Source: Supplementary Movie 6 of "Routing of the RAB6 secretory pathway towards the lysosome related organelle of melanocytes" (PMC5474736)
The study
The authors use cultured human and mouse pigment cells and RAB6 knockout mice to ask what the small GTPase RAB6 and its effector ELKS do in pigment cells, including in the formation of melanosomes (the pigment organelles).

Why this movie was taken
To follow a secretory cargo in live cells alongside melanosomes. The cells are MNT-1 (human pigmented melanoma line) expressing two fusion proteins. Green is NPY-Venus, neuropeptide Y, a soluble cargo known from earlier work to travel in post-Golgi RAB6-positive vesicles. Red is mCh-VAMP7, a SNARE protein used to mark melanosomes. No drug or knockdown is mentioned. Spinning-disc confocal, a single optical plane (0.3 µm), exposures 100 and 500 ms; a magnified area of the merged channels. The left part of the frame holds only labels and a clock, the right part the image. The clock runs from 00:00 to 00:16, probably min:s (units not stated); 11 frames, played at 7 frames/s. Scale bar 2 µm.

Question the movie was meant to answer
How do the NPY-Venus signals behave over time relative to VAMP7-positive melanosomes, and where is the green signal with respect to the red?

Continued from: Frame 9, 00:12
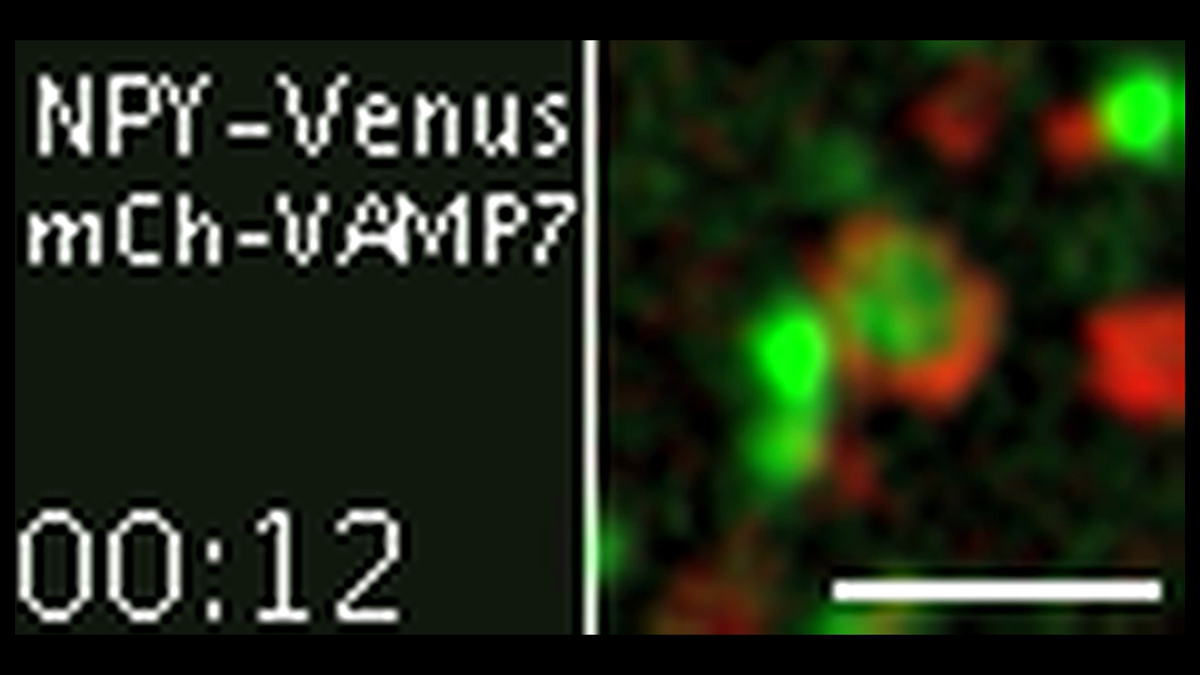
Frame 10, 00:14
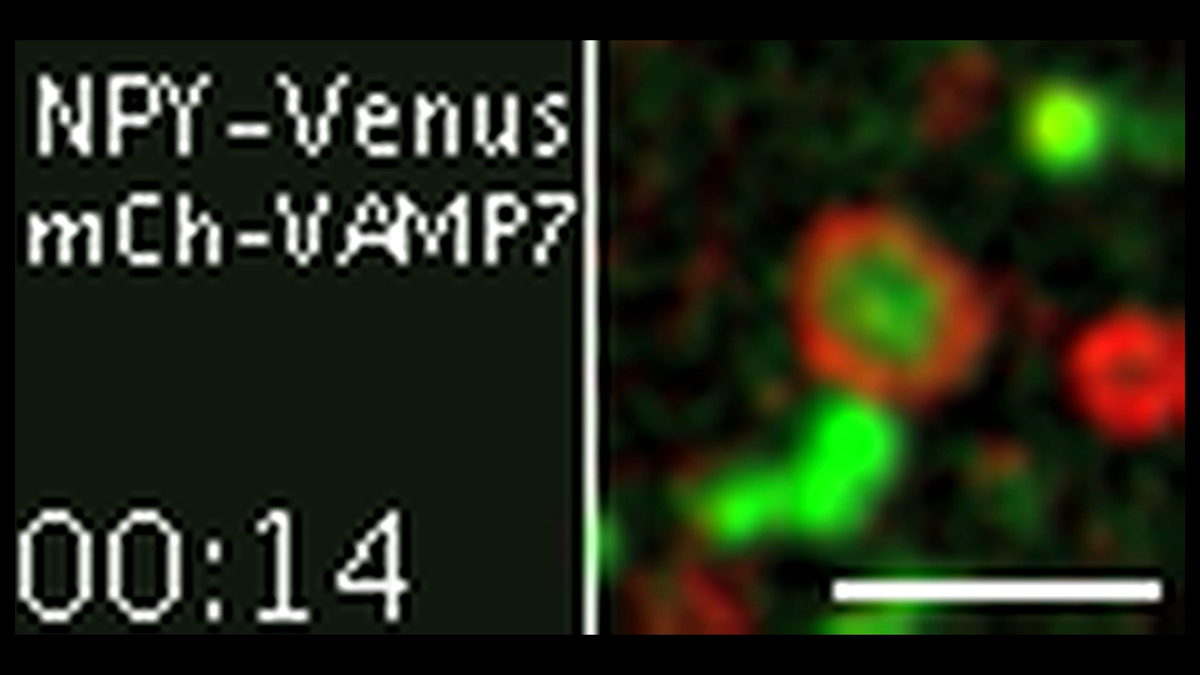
The ringed melanosome keeps its NPY while an NPY-rich carrier meets it again at a new site. The bent carrier body has apparently swung about 0.6 µm around the rim, one end now against the VAMP7 membrane. Alternatively, the former outer lobe moved in and another carrier joined it. Either way, contact seems mobile and repeatable, and the carriers remain full.

VAMP7 now forms a sharper, nearly complete ring that separates the carrier from the lumen. Luminal NPY is similar in strength and most evident near the centre, with no peak beside the new contact. It therefore looks like retained content, with no sign of fresh delivery here.

The VAMP7-rich neighbour now appears as a small ring with little NPY inside, supporting its identity as a melanosome. This argues against general bleed-through, though its lumen is barely resolved. Farther off, an NPY body has moved about 0.5 µm onto the site of the VAMP7 structure beside it; their renewed overlap suggests repeated contact, but stacking or fusion remains possible.

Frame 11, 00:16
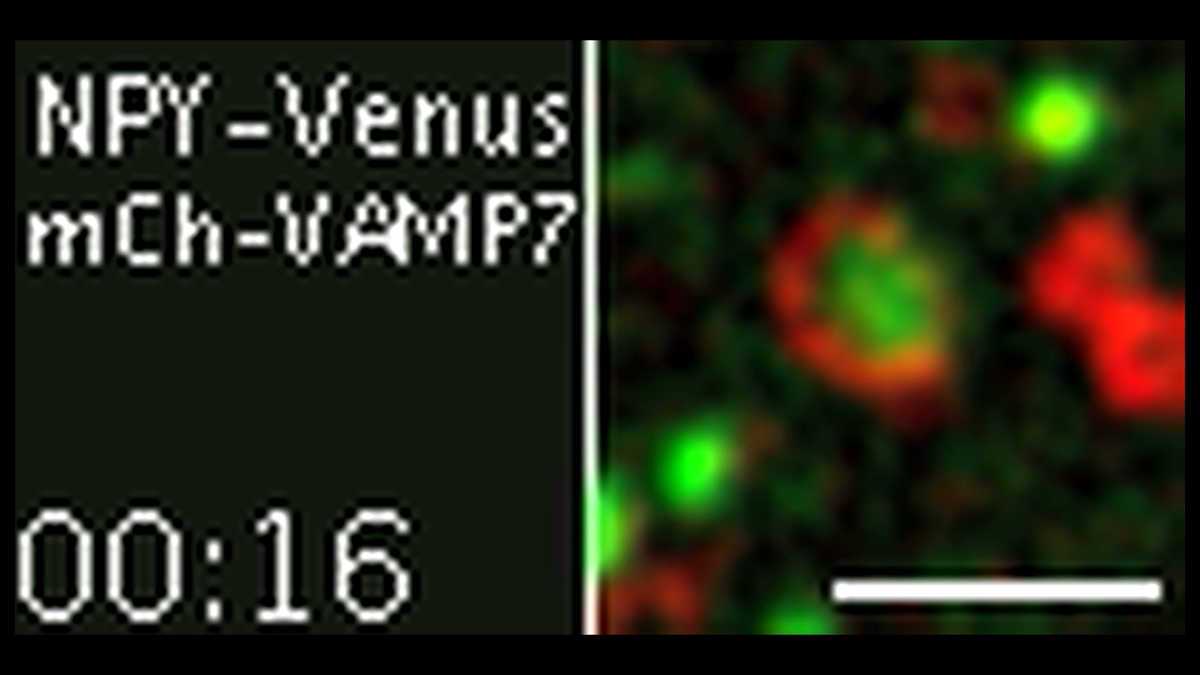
The ringed melanosome ends the movie still holding NPY, although no carrier now touches it. The NPY-rich lobe that met its rim at 00:14 is gone, and the nearest carrier, a compact body probably left from the bent structure, lies about 0.8 µm away. Adjacent carrier blur therefore cannot account for the luminal signal, which most likely reports NPY inside the organelle. The melanosome has also drifted about 0.4 µm since 00:09, and its NPY has travelled with it, as enclosed content would. Luminal strength is within earlier variation. The missing lobe could have detached, left focus or fused; dilution, and any quenching of Venus in an acidic lumen, could hide much of a delivery, so its loss alone proves nothing.

Luminal NPY now sits about 0.1 µm off centre, on the side away from the earlier carriers, where the VAMP7 rim is also weakest. The melanosome probably tilted or moved between the two exposures, although unevenly packed content is possible. Its small VAMP7-rich neighbour now abuts a second VAMP7 structure, without evidence of merging.

Overall, NPY inside this melanosome rose about 1.5-fold above the cytoplasm on the displayed scale, mainly between 00:06 and 00:08, and persisted, supporting delivery by secretory carriers, although the fusion event itself was not resolved.

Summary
Pigment cells build melanosomes by delivering cargo in membrane carriers. NPY-Venus marks the soluble content of secretory carriers, while mCh-VAMP7 marks the melanosome membrane, so fusion should place NPY inside a VAMP7 rim. At 00:00 one melanosome, about 0.9 µm across, held weak luminal NPY; a bright carrier lay just outside, and a dim NPY body about 0.6 µm from the rim. The bright carrier touched the rim at 00:01 and withdrew by 00:03 without evident filling. The melanosome, drifting steadily, met the nearly stationary dim body, which overlapped the rim from 00:03 and joined an NPY link to the carriers by 00:06. By 00:08 luminal NPY was brighter and broader, strongest on the carrier side. It became more even by 00:11 and persisted as the carrier loosened its contact at 00:12, met the rim again at 00:14 and was absent from it at 00:16. The melanosome drifted about 1.2 µm overall, with NPY following it. Luminal NPY rose about 1.5-fold above the cytoplasm on the displayed scale. Gain and retention suggest delivery, perhaps partial because carriers stayed bright, but no frame captured a fusion pore opening.

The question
The movie answers this partly. NPY carriers move around the VAMP7-positive melanosome, touch it repeatedly, and leave more NPY evident in its lumen. Comparing 00:00 and 00:04 with 00:08 shows the gain; 00:12 and 00:16 show it persisting inside the rim, with a gap and then no carrier beside it. By the end NPY is therefore both in separate carriers and, most likely, enclosed by the VAMP7 membrane. The rim kept similar width and brightness across the gain, and a brighter VAMP7 neighbour stayed near background for NPY when clear of the ringed melanosome, so focus change or bleed-through is an unlikely explanation. The location is fairly clear; the route is not. Luminal NPY was present at the start, the gain began where the melanosome slid onto the dim NPY body, carrier identities are uncertain at about 1.6 s per frame, and only one melanosome is followed. Nor does the movie test RAB6, which is not labelled.

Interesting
First, carriers contact the rim repeatedly and at different sites while staying bright. This could mean mobile tethering or brief, partial fusion, or simply crowding. Contact is clear; partial fusion is a guess, though small pores that fail to expand are proposed to explain kiss-and-run exchange between late endosomes and lysosomes (PMC8186482). In the companion RAB6 movie (Supplementary Movie 5), a RAB6 patch instead stays at one melanosome's edge for roughly 20 s. Faster volumetric imaging with a membrane-labelled carrier, with and without ELKS, would test whether these are different stages.

Second, the smaller VAMP7 neighbour, ring-like at 00:14, holds almost no detectable NPY. Melanosomes may differ in maturity, receptivity or delivery history, or acidity may quench Venus. Confidence is low, with one small lumen. Stage markers, correlative electron microscopy and a pH-resistant tag would separate these.

Third, some NPY bodies overlap VAMP7, including one far from the ringed melanosome at 00:16. They may carry VAMP7 for fusion, be fused compartments, or be stacked within the optical section. The overlap is visible; its cause is uncertain, and an earlier overlap resolved into neighbours. VAMP7 is needed for endosome-to-melanosome cargo delivery in mouse melanocytes (PMC4582192), but whether it serves NPY carriers is open. Simultaneous two-colour super-resolution imaging, single-label controls and VAMP7 depletion could test this.

